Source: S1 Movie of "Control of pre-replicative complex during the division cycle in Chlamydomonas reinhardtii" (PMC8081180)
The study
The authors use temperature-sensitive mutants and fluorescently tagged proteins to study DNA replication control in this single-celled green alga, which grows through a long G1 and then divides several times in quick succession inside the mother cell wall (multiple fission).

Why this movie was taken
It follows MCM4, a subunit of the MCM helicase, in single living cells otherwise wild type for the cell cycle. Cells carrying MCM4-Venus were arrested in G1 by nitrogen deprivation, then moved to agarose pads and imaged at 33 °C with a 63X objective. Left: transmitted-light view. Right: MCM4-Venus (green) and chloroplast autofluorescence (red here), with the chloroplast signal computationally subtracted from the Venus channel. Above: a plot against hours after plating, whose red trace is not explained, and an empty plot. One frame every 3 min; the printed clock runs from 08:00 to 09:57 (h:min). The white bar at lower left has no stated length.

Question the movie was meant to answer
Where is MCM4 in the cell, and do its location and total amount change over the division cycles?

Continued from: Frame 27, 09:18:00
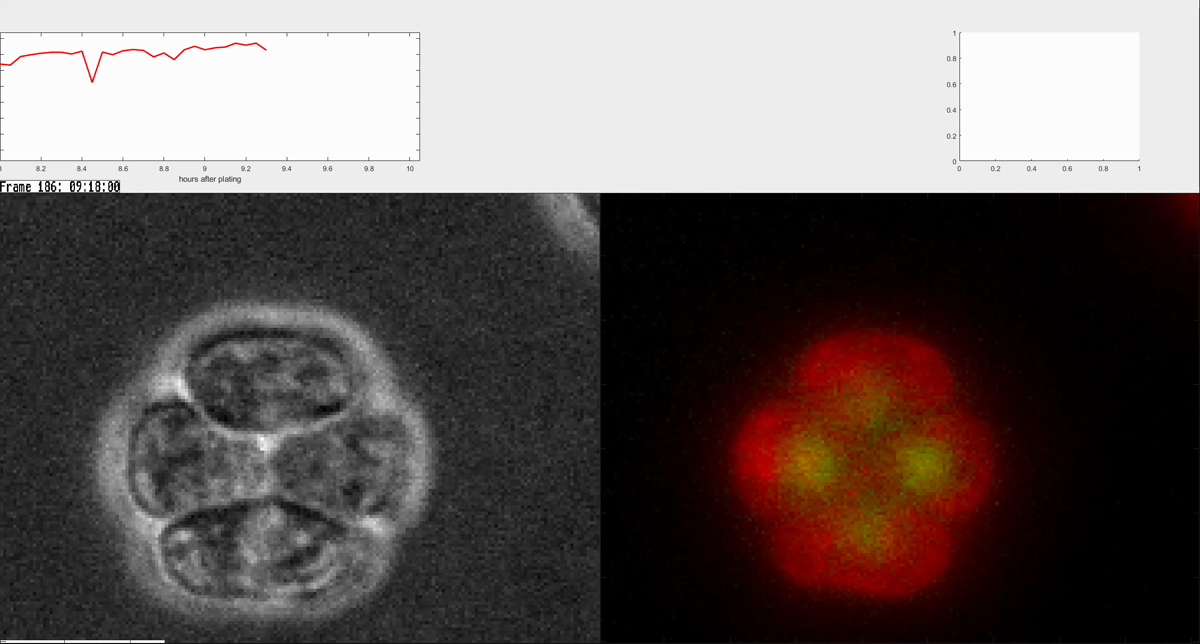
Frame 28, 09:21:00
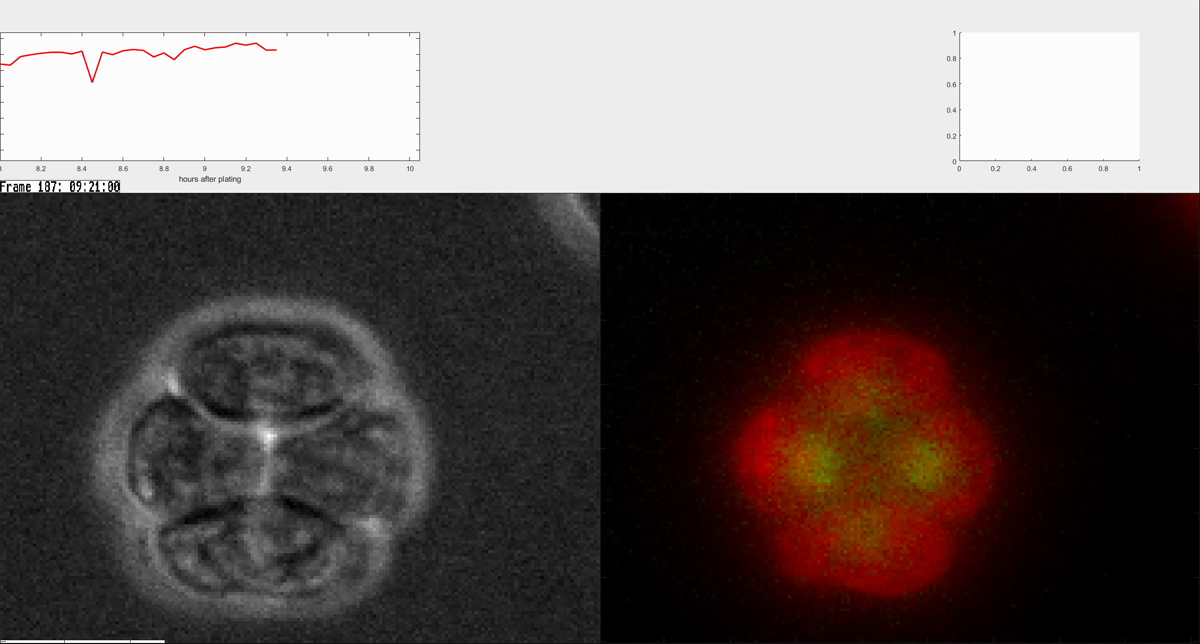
The four daughters remain in the gap after their second mitosis, with MCM4 still concentrated in their nuclei and no new furrow in any of them. MCM4-Venus is slightly softer and dimmer in all four cells, but the two brighter nuclei stay distinct and in place. This is far short of the near-complete haze at 08:03 and 08:51, so it is probably not the start of a third mitosis. The contact between the two touching cells also sharpens into a continuous bright line while the pale body in a neighbouring cell becomes less distinct, which points to a small focus change. Chloroplast autofluorescence and the trace are nearly steady.

The sharper line supports the reading that these two cells are fully partitioned, though it need not mean new wall. Thirty minutes after the last dispersal, the nuclei could be replicating for another round or resting; nuclear MCM4 alone fits both.

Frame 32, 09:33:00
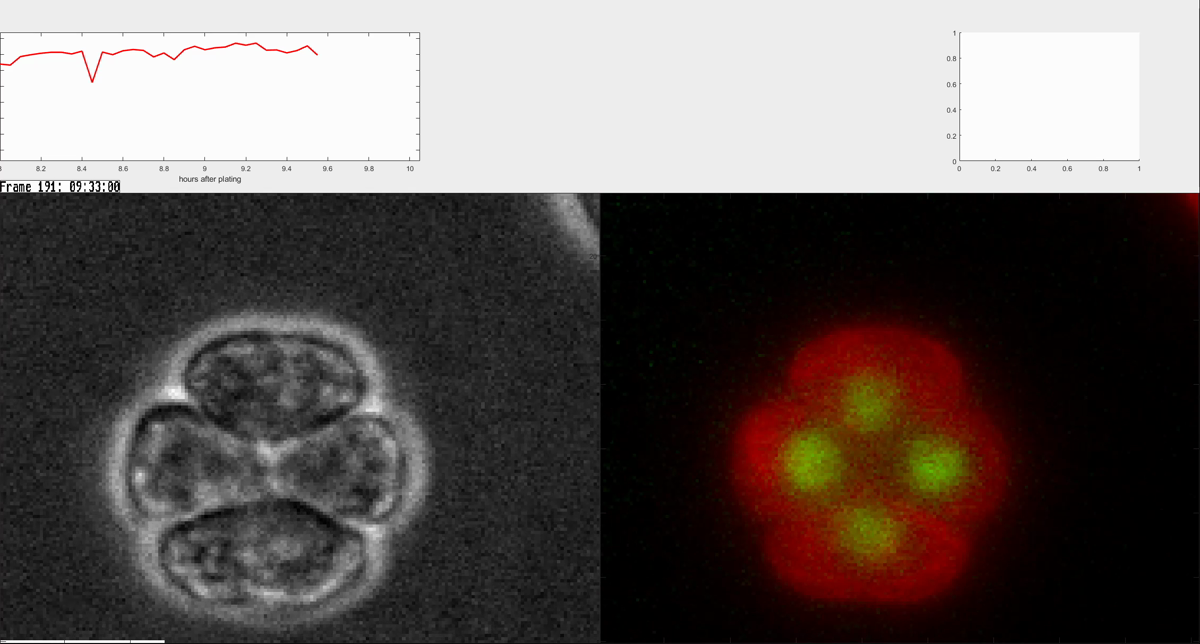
All four daughters remain between mitoses, with MCM4 concentrated in one nucleus each. The two weaker nuclei become more compact by 09:27, and although one blurs again at 09:30, all four are distinct balls by 09:33. This confirms that the softening at 09:21 was not the start of dispersal, and it supports depth as the reason two nuclei looked weak.

Cell outlines sharpen too, so better focus probably explains part of the MCM4-Venus gain. The summed signal also rises by about 40% from 09:21 to 09:33, in all four cells, which focus alone would not readily produce. Accumulation of MCM4 could add to it. The chloroplast signal used to correct Venus dips slightly at 09:33, however, so one frame's height should not be read as synthesis.

No daughter is cleaving: a pale line across one cell at 09:24 is gone by 09:27, too brief for a division plane. The contact between the two touching cells shortens towards a point, either because their neighbours press closer or because the focal plane has shifted.

The nuclei have now kept MCM4 for most of the 42 minutes since the last dispersal. If these cells repeat the earlier 48-minute interval, a third mitosis should come near 09:39; continued compact nuclei well beyond then would mean a slower cycle or exit from division.

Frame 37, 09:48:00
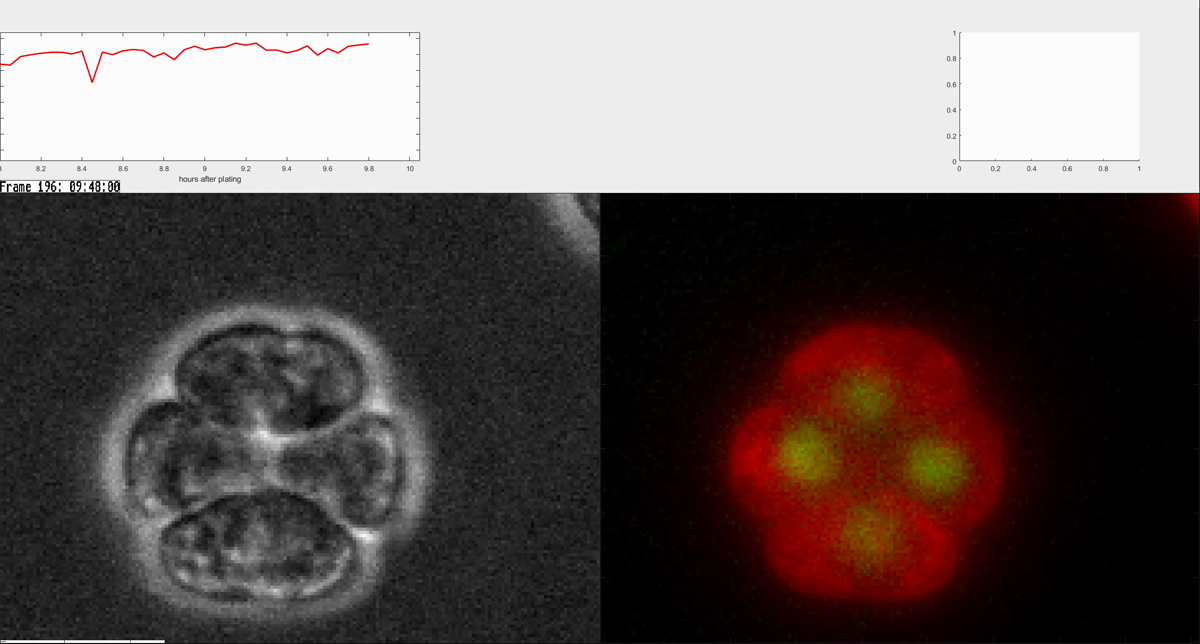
The four daughters have passed the time predicted for a third mitosis without releasing MCM4. Each still holds it in a single nucleus at 09:48, about 57 minutes after the last dispersal, against 48 minutes between the first two. A missed brief release is unlikely, because it would have left eight nuclei. The cells are therefore either in a slower cycle or finished at four. In *Chlamydomonas*, the number of divisions depends on mother-cell size (PMC4841777), so these daughters may be near the limit. However, MCM4 is reported to stay high until the terminal division and then to be degraded (PMC9448001), so its persistence here gives some weight to another round, though how soon degradation begins is not known.

MCM4-Venus is somewhat dimmer at 09:48 in all four nuclei, and its summed signal falls by about 14% from 09:45, back to the level around 09:12 to 09:21. There is no general haze, so small focus changes, bleaching or modest loss could explain it. One daughter has a shallow notch on its outer edge in this frame only; with its nucleus intact, shape change is likelier than a furrow, as at 08:39. The contact between the touching pair lengthens by 09:39 and shortens again by 09:48, so its shortening at 09:33 was not lasting separation.

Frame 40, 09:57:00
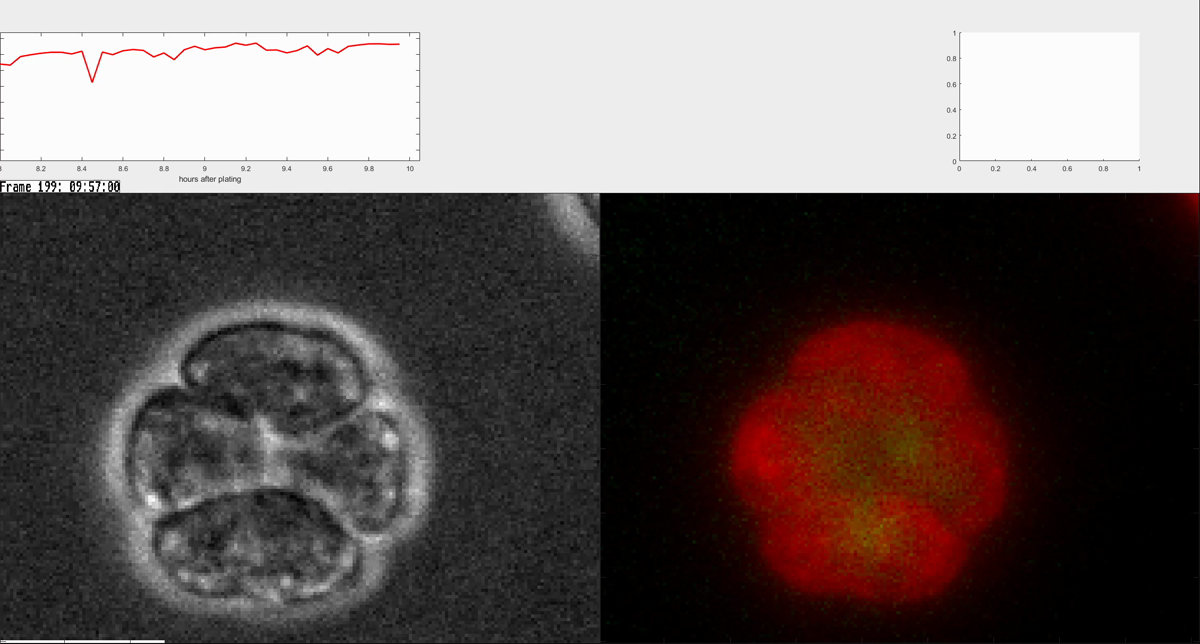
The daughters are probably entering a third mitosis, releasing MCM4 cell by cell. All four nuclei are still compact at 09:51. By 09:54 one of the touching pair has lost its nuclear ball to a haze while its partner's stays bright, and by 09:57 the partner has dispersed too. One neighbour's weaker patch also fades, while the other's persists. Staggered loss, with chloroplast autofluorescence and the trace steady, argues against a focus or illumination change.

The first cell to disperse has a faint concentration nearer the centre by 09:57, perhaps early reimport, and its summed Venus has stopped falling after losing about 40%. Both fit release better than the degradation of MCM4 reported after the last division (PMC9448001), which remains the main alternative. The gap since the last dispersal is about 63 to 66 minutes, against 48 before, so this cycle is slower and less synchronous.

The movie ends before eight nuclei or new furrows appear, so this mitosis is unconfirmed. Overall, MCM4 stays nuclear between divisions and leaves only briefly around mitosis, with no sign of prolonged export in S phase as in budding yeast. Its summed signal dips at each dispersal and recovered promptly after the first two, so no division is followed by a lasting loss within the movie.

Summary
This *Chlamydomonas* cell divides by multiple fission, alternating rapid mitosis and cleavage inside the mother wall. MCM4 must be available to license DNA again before each replication round. At 08:00 MCM4-Venus fills one nucleus at the open end of the cup-shaped chloroplast. It disperses at 08:03 and regathers in two nuclei by 08:06, and a furrow then cuts through cytoplasm and chloroplast, nearly separating the daughters by 08:27. MCM4 stays nuclear until both daughters disperse it together by 08:51. Four nuclei regain it by 08:54, new planes cross the first by 08:57, and the boundaries look complete by about 09:12. After a longer gap, three of the four cells lose compact signal by 09:57, probably entering a third mitosis, though the movie ends before eight nuclei appear. The quick return suggests that MCM4 escapes through an opened nuclear barrier and is reimported. Licensing and replication themselves are inferred, because neither is labelled.

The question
The movie answers location clearly and total amount approximately. MCM4 is concentrated in nuclei between divisions (08:00, 08:27, 09:33) and leaves briefly around mitosis (08:03, 08:51), returning within about 3 minutes (08:06, 08:54). The softer signal at 08:30 and 09:21 was probably focus. There is no sign of prolonged export during the intervals that should contain S phase. Background-corrected Venus summed over the whole cell dips by about half at 08:03 and a quarter at 08:51, then recovers within minutes. It is higher in the four-cell stage than at the start, so no division is followed by lasting loss. This fits the report that MCM4 stays high through multiple fission and is degraded after the terminal division (PMC9448001), which this movie does not reach. Partial turnover cannot be excluded, because the dips mix real change with haze lost to the chloroplast correction and focus. The unexplained trace closely follows total chloroplast autofluorescence, including the 08:27 illumination dip, so it is not a measure of MCM4.

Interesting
1. The third cycle seems slower and less synchronous: the dispersals are 48, then about 63 to 66 minutes apart, and the last is staggered between cells. Falling cell size or CDK activity could delay the final mitosis. I am moderately sure of the timing in this one cell, but not of the cause. Longer movies of many cells, relating interval to daughter size, would test it.

2. MCM4's release is probably a general loss of nuclear identity rather than regulated export of the helicase. In the paper's Ble-GFP movie, that nuclear-localised reporter also disperses and regathers in two, then four nuclei. The *Chlamydomonas* envelope does not break down before spindle formation, and in *Volvox* leakage is thought to come from altered nuclear pores, because the polar openings are probably sealed (PMC9026201). The shared dispersal is convincing; the route in this alga is a guess. A tagged pore protein imaged with MCM4 would test it.

3. MCM4 is back in daughter nuclei before cleavage is complete (08:06, 08:54). In the paper's *cdc27-6* movie, in which the anaphase-promoting complex is defective, the one cell shown disperses MCM4 and keeps it as a haze for about nine hours. Release therefore probably does not need this complex, but return does, presumably through mitotic exit, which would tie licensing to the end of mitosis rather than to cytokinesis. This rests on one mutant cell. Markers of chromatin-bound MCM, with cleavage blocked or unblocked, would test it.

